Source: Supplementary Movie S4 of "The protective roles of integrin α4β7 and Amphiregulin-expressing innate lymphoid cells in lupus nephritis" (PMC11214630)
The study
The authors ask how group 2 innate lymphoid cells (ILC2s) adhere and move in the kidney, using mouse lupus models, flow cytometry, sequencing and adhesion assays on purified cells.

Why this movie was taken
It is one of four live-imaging movies of ILC2s sorted from the kidneys of mice given IL-33 to expand these cells. Cells were placed in wells precoated with one protein (MAdCAM-1, VCAM-1, E-cadherin or fibronectin), then blocked with BSA. The caption does not name the coating; the order in the methods suggests fibronectin, but this is unsure. Single panel, greyscale transmitted light, no fluorescent marker apparent; the small bright bodies are the cells. 60x, 37 °C, 5% CO2. The methods state images every 30 s for 30 to 60 min; the printed clock runs 00:00 to 00:21, probably hours:minutes. No scale bar.

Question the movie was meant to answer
How do kidney ILC2s behave on this coated surface over time, in shape, attachment and position?

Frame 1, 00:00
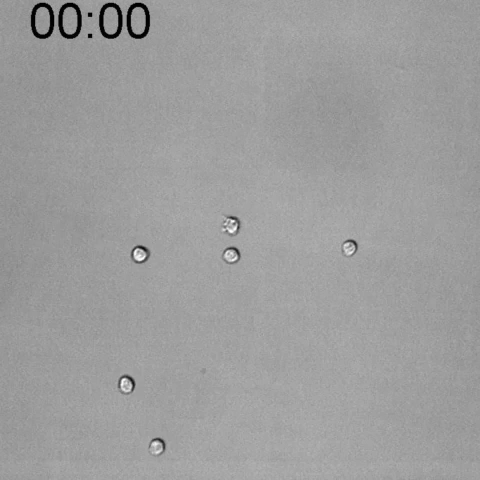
Group 2 innate lymphoid cells are tissue-resident lymphocytes without antigen receptors; they respond to alarmins such as IL-33, which was used here to expand them in the kidney before sorting. To hold their place in tissue or crawl through it, lymphocytes generally use integrins: α4β7 binds MAdCAM-1, α4β1 binds VCAM-1 and fibronectin, and αE(CD103)β7 binds E-cadherin. Bound, activated integrins link to cortical actin, so a cell on a suitable ligand can flatten, polarise and pull itself forward, while a cell without grip stays round. The well offers one such ligand, possibly fibronectin, with BSA limiting nonspecific sticking, so the movie asks what these cells do with that single cue.

At the start, the six cells in view are mostly unspread. Five are compact and nearly round with sharp refractile edges, which suggests a contracted actin cortex and little flattening, with no clear front or rear. The sixth, the upper of the close pair, has an irregular, knobbly margin on one side, which could be blebs or ruffles probing the surface, or early damage from sorting. Roundness alone does not show whether a cell is attached; later shape changes and displacement will have to tell us that.

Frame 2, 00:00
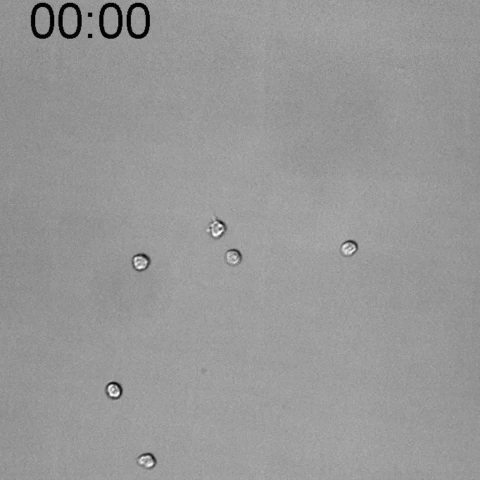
The ILC2s are already behaving differently from one another: some shift by most of a cell diameter while others stay put. The two lowest cells and the knobbly cell move furthest, the left-hand cell moves about half a diameter, and its round neighbour and the far-right cell barely move. Because the far-right cell stays put, whole-field drift cannot explain this; the cells probably differ in how firmly they hold the surface.

Most movers remain round with no front or rear, and three shift in roughly similar directions. This fits weakly tethered cells carried or rolled by gentle fluid motion at least as well as integrin-driven crawling. The lowest cell does become elongated and two-lobed, perhaps early polarisation, or merely a turn. The knobbly cell now extends a thin process on one side and a small knob on another, so its surface is being remodelled. This could be exploratory protrusion, though damage is still possible.

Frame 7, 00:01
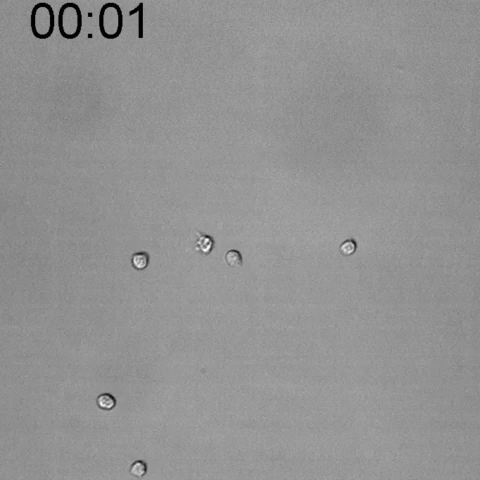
The ILC2s continue to sort into held and loosely held cells. The knobbly cell moves about one diameter and the two lowest cells roughly two-thirds of one, all in nearly the same direction, while the far-right cell and the knobbly cell's round neighbour stay put. Cells crawling independently on a uniform coating would rarely agree so well, so this strengthens the case for passive carriage with weak or no grip. The lowest cell has lost its two-lobed outline and is compact again, which weakens the idea of early polarisation.

The left-hand cell, which moved earlier, now barely shifts, perhaps because enough integrin bonds have formed to hold it. The stationary round neighbour loses its sharp refractile rim on one side, possibly as that margin thins and begins to spread, though a tilt or focus change could look similar. The knobbly cell keeps several projections clustered on one side. Since it still travels with the other movers, these projections do not appear to anchor it.

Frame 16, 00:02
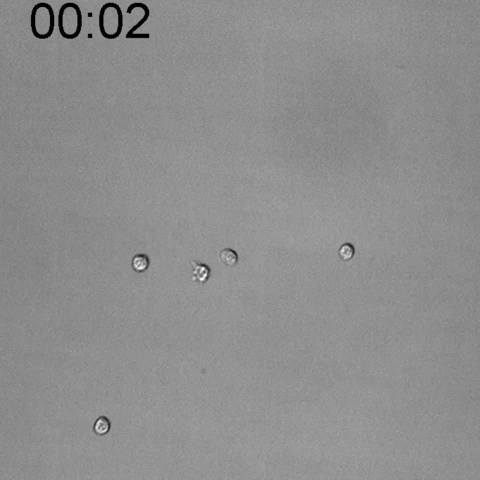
The three mobile ILC2s are still travelling together, which looks more like a shared push than independent migration. The knobbly cell passes between its two held neighbours, covering about one and a half diameters. The lower-left cell covers slightly less, and the lowest leaves the field in the same direction. All three first advance by about one diameter, then the two still in view slow together, as expected if a weak current were fading. Crawling is not excluded, since the speed is within reach of fast lymphocytes.

The knobbly cell keeps its projections on the same flank as it travels, so it seems to glide rather than roll, contrary to what I suggested earlier. The lower-left cell becomes angular, then oval along its path, which could be cortical remodelling or turning.

The three other cells shift only slightly, consistent with tethering. The round neighbour's outline is rounded again, but the whole cell stays paler and less refractile than its companions, which keep their contrast. Slight flattening of this one cell is therefore still possible, as is a small difference in height; a focus change across the field is not the cause.

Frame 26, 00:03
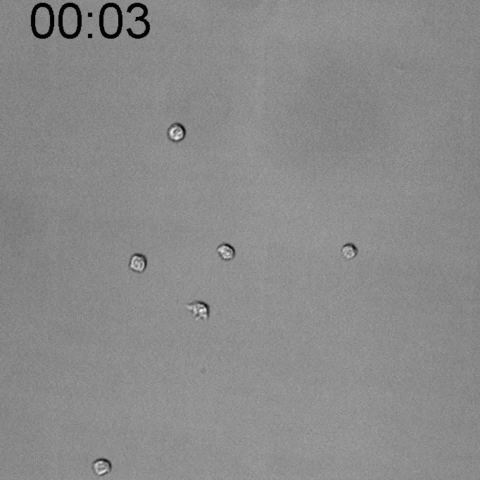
A new ILC2 appears to be settling out of the medium, and its path gives a direct hint of the flow. It first enters as a bright, out-of-focus body, as expected of a round cell above the focal plane. It then seems to come into focus about three diameters along the same direction as the movers, assuming it is the same cell. Over that step the knobbly and lower-left cells advance only a little over one diameter. A suspended cell cannot crawl, and fluid normally slows near a surface, so the shared drift is probably current. The two older movers keep a nearly even pace, so my suggestion that the current was fading was premature.

The held cells resist this push. The round neighbour even shifts about a third of a diameter against it and regains its sharp refractile rim, so if it had begun to flatten, it has rounded up again. It and the left-hand cell become slightly more angular, perhaps early cortical remodelling. The knobbly cell's process is now broader and tapered, but still does not anchor it.

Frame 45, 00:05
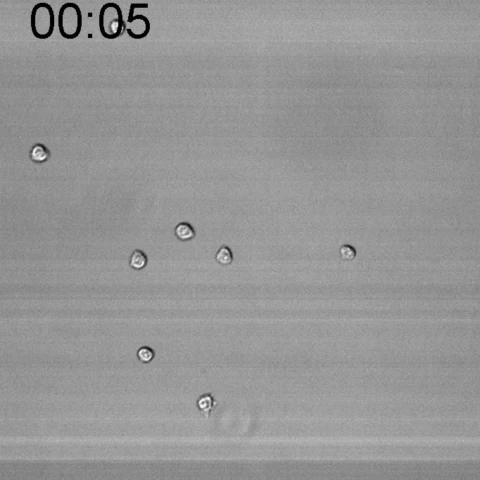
The loosely held ILC2s are still being carried along, and matched speeds now show this most clearly. The cell that came into focus last time and the knobbly cell each advance about five diameters, both speeding up from about one to 1.6 diameters per step despite very different surfaces. This fits near-surface current better than two independent crawling programmes. Another out-of-focus body appears, and a sharp cell then lies about eight diameters downstream; if it is the same cell, it is a second suspended cell travelling faster than those near the surface.

Two more cells enter from upstream and fare differently. One joins the drift at 1.2 to 1.7 diameters per step. The other, now the uppermost cell, slows from most of a diameter per step to about a third and then hardly moves while its companions keep their pace, so it is probably being captured, by integrin bonds or nonspecific sticking.

The knobbly cell's process swings from sideways to pointing ahead, so the cell probably turns as it drifts, correcting my "gliding on one flank". The left-hand cell and the round neighbour stay put but now both taper on their upstream side, perhaps because bonds there are stretched by drag, or because the cells are polarising.

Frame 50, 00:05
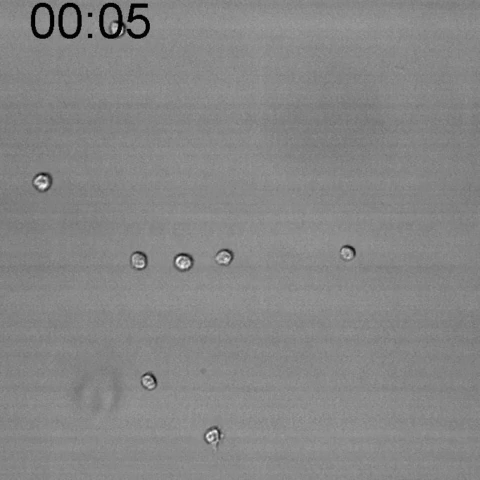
The ILC2s now show most directly that grip, not location, separates movers from held cells. One loosely held cell drifts into the gap between the left-hand cell and its round neighbour, about two diameters from each, and both stay put. A current pushing the middle cell should also reach these two, so they are probably tethered, whether by integrin bonds or nonspecific sticking. Four widely spaced movers, the knobbly cell among them, each advance about one and a half to two diameters in nearly the same direction, again favouring passive transport over independent crawling.

Both held cells have lost their upstream taper: the left-hand cell is blunt and the round neighbour is now a broad oval. The taper was therefore transient, which weakens my suggestions of sustained bond stretching or stable polarisation; brief cortical remodelling or rocking on a tether could explain it. The knobbly cell's process still points ahead, so the cell has not visibly turned during this step. None of the cells clearly spreads.

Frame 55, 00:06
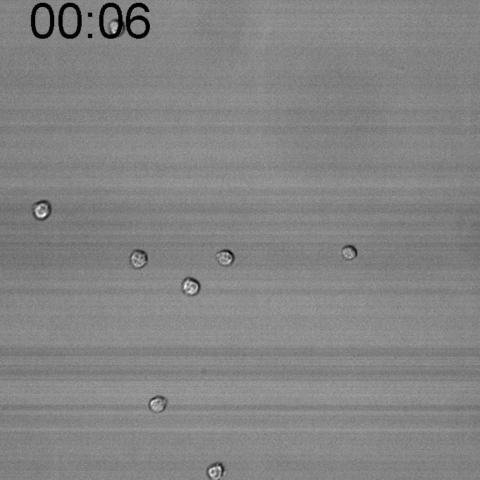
The ILC2s keep the same division: loosely held cells drift downstream while tethered cells resist the push. The cell between the left-hand cell and its round neighbour has moved on past them, so it was only passing through and made no lasting contact with them or the coating there. The left-hand cell, its neighbour and the far-right cell shift by less than a tenth of a diameter, as does the uppermost cell, probably a fourth tethered cell.

The four movers share a general heading, but less tightly than I implied: three cover about 1.4 to 1.6 diameters and the knobbly cell about two, with paths fanning by roughly 20 degrees. Brief, weak bonds or different heights above the surface could cause this spread, so some active contribution is not excluded. The lower-left mover changes from oval to round, through turning or cortical relaxation, without forming a stable front. The knobbly cell's process would now lie beyond the field, so its fate is unknown. No cell visibly spreads or newly arrests.

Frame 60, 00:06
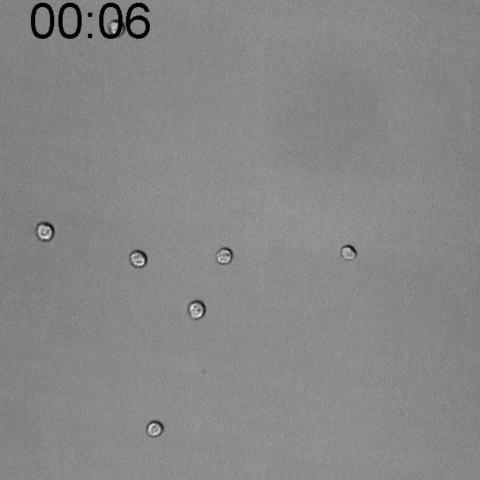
The loosely held ILC2s keep drifting, and they do so without the body shape expected of crawling cells. The three movers still in view each advance about 1.2 to 1.4 diameters in the same general direction, again fanning by about 20 degrees. If frames are 30 s apart and the cells are 7 to 8 µm wide, that is close to 20 µm per minute. On an ICAM-1 coating, activated T cells averaged about 5 µm per minute, the fastest cell about 13, although brief bursts went higher (PMC3428288). Cells crawling on their own usually show a leading edge and a trailing uropod, but these remain almost round, so passive carriage is still the better explanation. The knobbly cell has left the field, as its path predicted.

The left-hand cell, its round neighbour, the far-right cell and the uppermost cell shift by about a tenth of a diameter or less. The round neighbour is now more circular and the far-right cell slightly angular, which may be small cortical changes or tilting on a tether. Holding on has not yet led to visible spreading.

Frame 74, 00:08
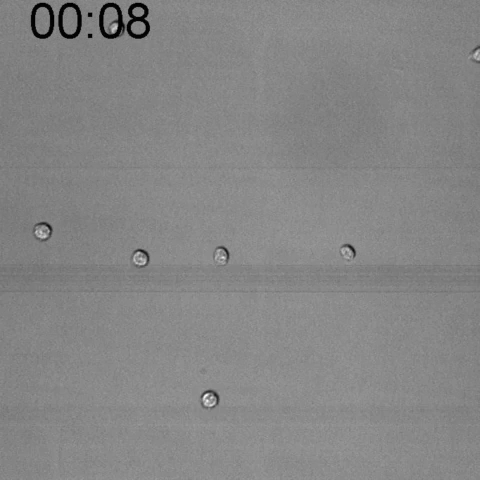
One previously drifting ILC2 appears to have gained a grip. The cell upstream of the left-hand cell, which by position was one of the last three movers, now shifts less than a fifth of a diameter, while the mover below the held pair covers about five. A third mover leaves the field and a cell entering at the far side travels the same way, so the current has not simply stopped. Integrin bonds forming during the drift probably caused the arrest, though nonspecific sticking would look the same. The arrested cell stays round, so holding does not require visible spreading.

The left-hand cell's round neighbour briefly shows a small knob on one side, then becomes oval along the flow. This may be protrusion followed by cortical remodelling, or tilting on a tether, since it stays in place.

A blurred body enters and a sharp cell then lies about ten diameters downstream; if they are the same cell, this is a third fast, suspended arrival supporting flow.

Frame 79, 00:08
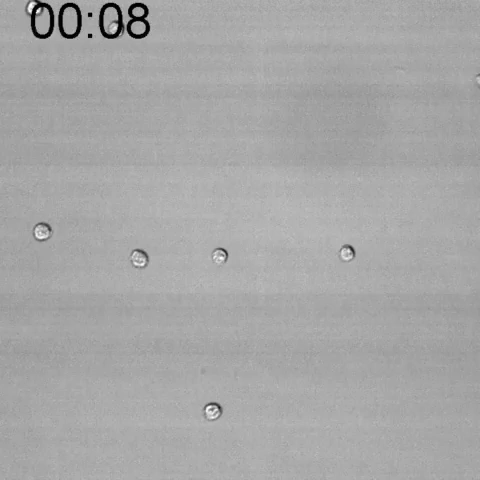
The remaining drifting ILC2 below the held pair may be starting to drag on the surface. It advances only about 0.7 of a diameter, while the cell leaving at the far side covers roughly 1.4 in almost the same direction. A fading current should slow both, so passing, weak bonds are a reasonable guess for the difference. The cells could also sit at different heights or in locally uneven flow, and the slower one remains round with no visible front. Another round cell enters from upstream.

The newly arrested cell again stays put, which strengthens the case that it has gained a grip. The left-hand cell, its neighbour and the far-right cell also hold within about a tenth of a diameter. The neighbour and the far-right cell both change from oval to nearly round, so their elongation was not stable polarisation. Cortical rounding or rocking on a tether could explain this, though a small focus change may contribute. Holding still brings no visible spreading.

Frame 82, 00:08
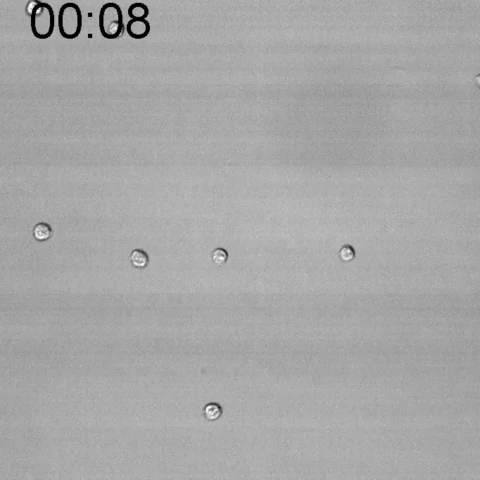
The ILC2s show no visible change over this interval: the held cells, the slower drifting cell below the pair and the cells at the field margins all keep the same positions and outlines. If only the drifting cell had stopped, that would point to new adhesion. Here even the cells entering and leaving have halted, and the clock still reads 00:08, so the movie is most likely repeating one recorded time point.

This stillness therefore cannot be read as simultaneous integrin arrest, loss of flow or a pause in crawling. It neither supports nor weakens my guess that the slower cell is dragging on passing bonds, and it adds nothing to the evidence that the cell upstream of the left-hand cell has gained a grip. The next real time point should test both: a cell that stays put while others drift on is probably held.

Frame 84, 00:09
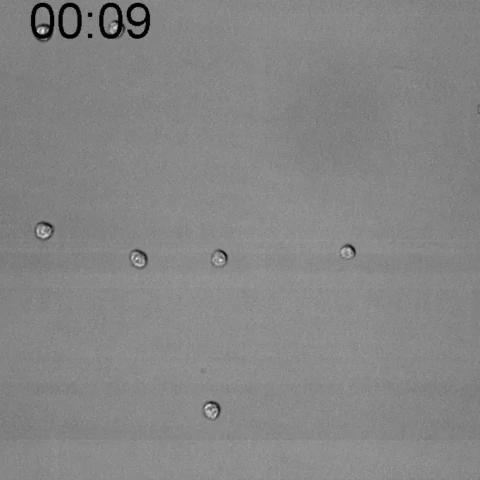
The slower ILC2 below the held pair has now stopped, which supports my guess that it was beginning to drag on the surface. It shifts by less than a tenth of a diameter, while the cell entering from upstream advances about 1.4 diameters along the usual flow direction, so the current is still running. Its slowing followed by arrest would fit a few weak integrin bonds giving way to enough bonds to resist drag, though nonspecific sticking would look the same, and one step does not show that the hold is stable.

The earlier arrested cell, upstream of the left-hand cell, also stays within about a tenth of a diameter, so its grip looks more secure. The four long-held cells keep their places too, leaving six apparently tethered cells. Their outlines change only slightly, and none flattens or forms a lasting front. On this coating, capture from flow is so far not followed by visible spreading or crawling.

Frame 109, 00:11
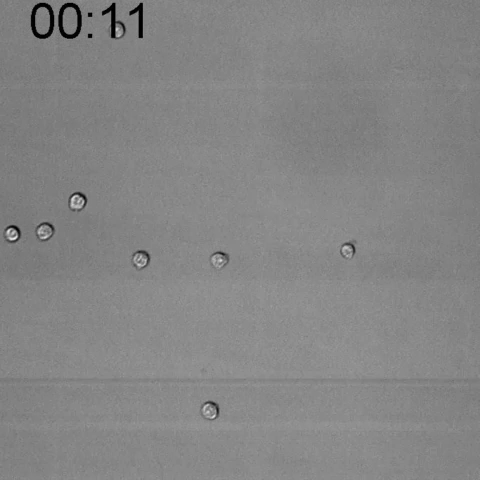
Another ILC2 appears to have been captured from the flow, and it stopped abruptly. It enters just upstream of the arrested cell nearest the left-hand cell and keeps pace with the other mover, at roughly 1.5 diameters per step. It then holds within a small fraction of a diameter, while that mover continues at about two diameters per step, so the current has not faded. Fast bond formation, perhaps by integrins already primed to bind, is a reasonable guess, though nonspecific sticking would look the same. A visible gap separates it from the earlier arrested cell, so direct contact probably did not stop it.

The lower cell keeps its position through several time points, so its recent arrest now looks stable, making seven apparently held cells. The far-right cell narrows and shows a tiny knob on its margin, possibly a brief protrusion or bleb, without moving. None of the held cells flattens or crawls, so capture still outpaces spreading.

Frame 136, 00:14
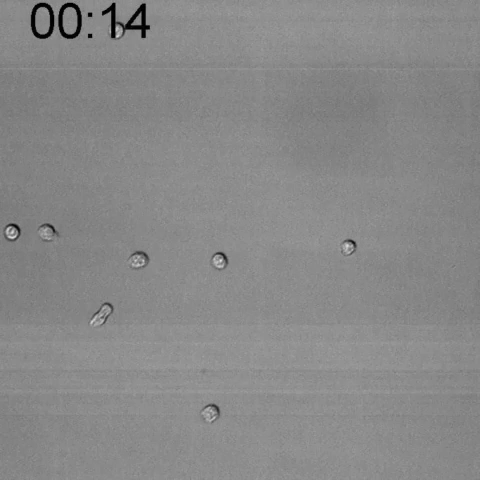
One ILC2 has gripped the surface only briefly and then let go. The drifting cell of the last note stops upstream of the left-hand cell, stays within about a third of a diameter for roughly a minute, draws out to a point on one side, and only then moves on. It covers about 1.5 to 1.8 diameters in each of four successive steps, close to its pace before the stop. At first it is compact with small, changing processes; it becomes long and waisted only in the last step.

Reshaping before departure suggests active polarisation, with actin pushing one end and myosin squeezing the rest. However, the steady pace is near 25 µm per minute if the cell is 7 to 8 µm wide, far above the average for T cells crawling on ICAM-1 (PMC3428288), and the long axis lies roughly 45 degrees off the path. A polarising cell that lost its bonds and was swept along is my best guess; with no other drifter in view, the current cannot be checked.

The other seven cells hold, excluding whole-field drift. The left-hand cell extends and withdraws a process, later becoming oval, while the far-right cell trades its knob for brief, broader protrusions. Held cells therefore probably keep probing without spreading.

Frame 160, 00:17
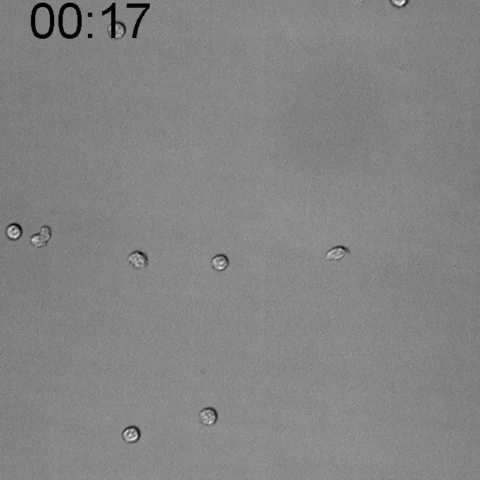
Two held ILC2s now behave actively, giving the best evidence so far for cell-driven movement. The far-right cell lengthens, tapers behind and shifts about 0.7 of a diameter toward the other cells, across the drifter's path. Its sideways travel and trailing, uropod-like process suggest polarised crawling, probably with actin advancing the front and myosin retracting the rear. The nearer of the two cells upstream of the left-hand cell edges one way, then reverses, changing from knobbly to round to two-lobed. A steady push would not cause this reversal, so active probing is likely, although a tether could limit its travel.

The released cell advances, pauses and rounds up, then covers about 1.4, 1.9 and 2.2 diameters in successive steps. Going faster while round supports loss of grip and passive carriage, with the pause perhaps a brief rebinding. The other five cells broadly hold. My emphasis on held cells probing without crawling now needs revision: attachment can probably support short, polarised movement here.

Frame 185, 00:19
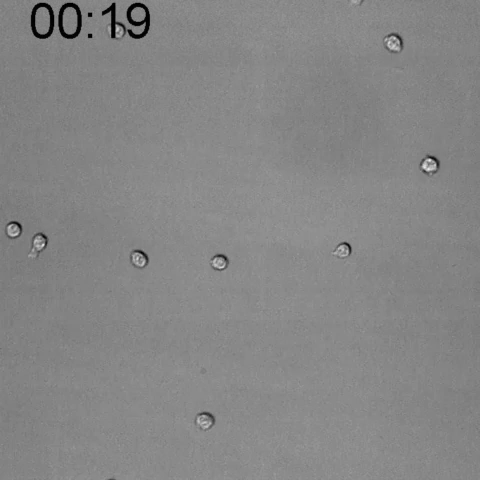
Held ILC2s now reshape by reversing direction, while another drifting cell is captured. The two-lobed cell near the left-hand cell sends its body into a broad lower end, leaving a thin lobe behind, then draws out long and returns, trailing a tail at the end it just left. The cell probably switches its actin-rich and contracting ends while a tether keeps its net shift to about a third of a diameter. A steady current cannot produce this.

The far-right cell rounds up, edges back about a third of a diameter and points the opposite way, so the persistent polarised crawling I inferred earlier is now less likely than back-and-forth probing.

A new arrival advances over two diameters per step, slows to about 1.5, then stops, while another cell still drifts about 1.7; bonds forming against drag would explain this, though nonspecific sticking remains possible. The released cell becomes teardrop-shaped and leaves the field.

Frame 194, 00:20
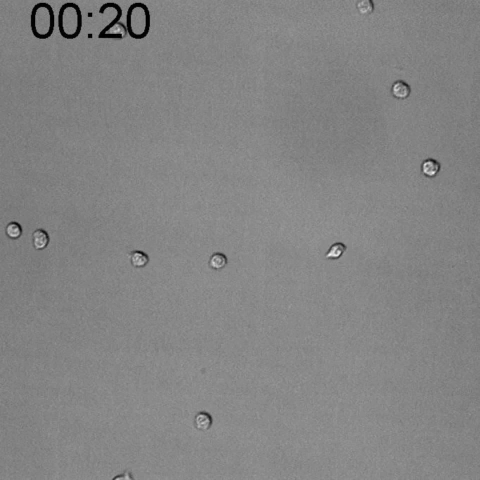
The held ILC2s keep remodelling without spreading, and the far-right cell of the earlier notes shows this best. It draws out into a spindle and shifts about 0.4 of a diameter toward the held pair, again across the drift. Its body moves toward the pointed process it already had on that side, so that process has probably become the front, or it is anchored and contraction pulls the body in. The cell that had been reversing withdraws its tail and becomes round, then oval, consistent with myosin-driven retraction.

The recently captured cell shows several small knobs that then smooth out, but it holds its place, so its grip looks more stable. The nearby drifter advances about 1.4, then 1.1 diameters, losing a lobe on its downstream side. Passing bonds may be slowing it, but uneven flow is possible. At the downstream margin, where only a sliver of a cell showed at 00:19, a cell now reaches into view against the drift with a pointed process. It lies about a diameter to one side of where the released cell left, so it may be a different cell, perhaps held just out of view and probing.

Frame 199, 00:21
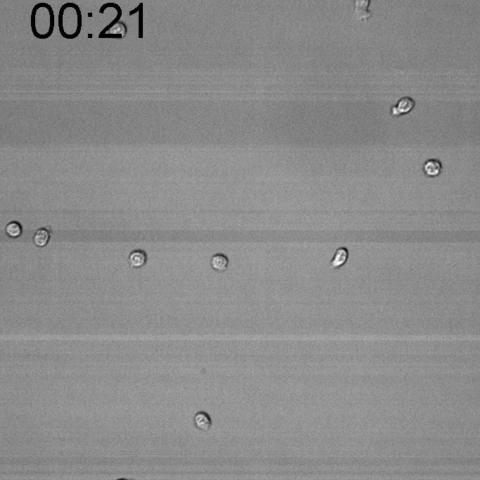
The loosely held ILC2s are now reshaping as well as the held ones. The remaining drifter slows again, to about 0.85 of a diameter, and changes from round to oval with a knob beyond a narrow neck. The knob points across its path, so it may be a bleb or a probing protrusion rather than a crawling front; passing bonds are a plausible brake. A cell at the upstream margin has lengthened and shows a ragged, thin-edged end, which could be a ruffling protrusion.

The far-right spindle stays elongated, bends and shifts about 0.4 of a diameter mainly downstream, with a small part of its move toward the held pair undone. Back-and-forth probing fits, though drag could contribute. The cell that had been reversing sends out a small knob, the lower cell tapers, and the left-hand cell rounds up, all nearly in place.

The downstream-margin cell has drawn back to a sliver, so its reach against the drift was brief, which fits probing on a tether better than crawling. By the end, this coating appears to permit capture and probing, without clear spreading or sustained migration.

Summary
ILC2s in this well met one coated protein under what looks like a weak fluid current, and each cell's behaviour depended mainly on whether it had grip. From 00:00 to 00:08, several cells, most of them nearly round, drifted together at about 1 to 2 diameters per step, roughly 15 to 30 µm per minute if they are 7 to 8 µm wide. T cells crawling on ICAM-1 average about 5 (PMC3428288). Meanwhile the left-hand cell, its round neighbour and the far-right cell held. Arriving cells were captured throughout, some gradually and some abruptly: at about 00:05, 00:07, 00:09, 00:10 and 00:19, probably by integrin bonds. One arrival gripped for about a minute near 00:11 to 00:12, drew out to a point and was carried off; it later paused, rounded up and then travelled faster, which suggests carriage. From 00:15 to 00:21, the far-right cell and one upstream cell stretched, tapered and reversed, probably through actin-driven protrusion and myosin-driven retraction. Long-held cells nevertheless ended within about a diameter of their starting places. Holding, releasing and probing are what such adhesion must balance in tissue, but no cell here spread lastingly or migrated persistently.

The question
The movie answers partly. In shape, ILC2s begin mostly round (00:00), and some become waisted, spindle-shaped or knobbed (00:14, 00:21), without clear flattening. In attachment, some hold from the start while others are captured later: at 00:05 a cell drifts between two held cells, and the cell below the pair that stops by 00:09 remains near there at 00:21. In position, the large displacements are mostly shared drift, so they do not measure motility; held cells make only short, reversing shifts. In the three companion movies, movers are two to three times slower and share a heading less closely, so displacement cannot be compared fairly between wells. Without a named coating, a BSA-only well or integrin blockade, the movie cannot show that the ligand causes the holding or shape changes.

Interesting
First, shape change seems to increase late: about a tenth of cell outlines were clearly elongated before 00:14 and about a fifth afterwards. In the companion movies about a third to over a half were already elongated in the first minutes. Adhesion may trigger slow outside-in integrin signalling, or cells may be recovering from sorting as they warm, so this well could simply have been filmed sooner after plating. Confidence is low to moderate, given the few cells. Compare shape over an hour on coated and BSA-only wells, with matched plating times.

Second, some ILC2s stop abruptly from drift while others pass, and one stopped and was lost again. They may differ in integrin amount or activation, as ILC2s are heterogeneous. Capture is fairly sure; integrin dependence is a guess. Use a flow chamber with set shear, integrin-blocking antibodies, and staining of captured and uncaptured cells.

Third, held cells reverse their shape with little net travel. Polarised T cells that move around a fixed contact, called tethers, are described on ICAM-1 (PMC3428288). These ILC2s may likewise be tethered too firmly to advance, or lack a directional cue. I am fairly confident of the reversals, less so of the cause. Image F-actin and myosin with a live reporter, add a chemokine gradient, and vary ligand density.

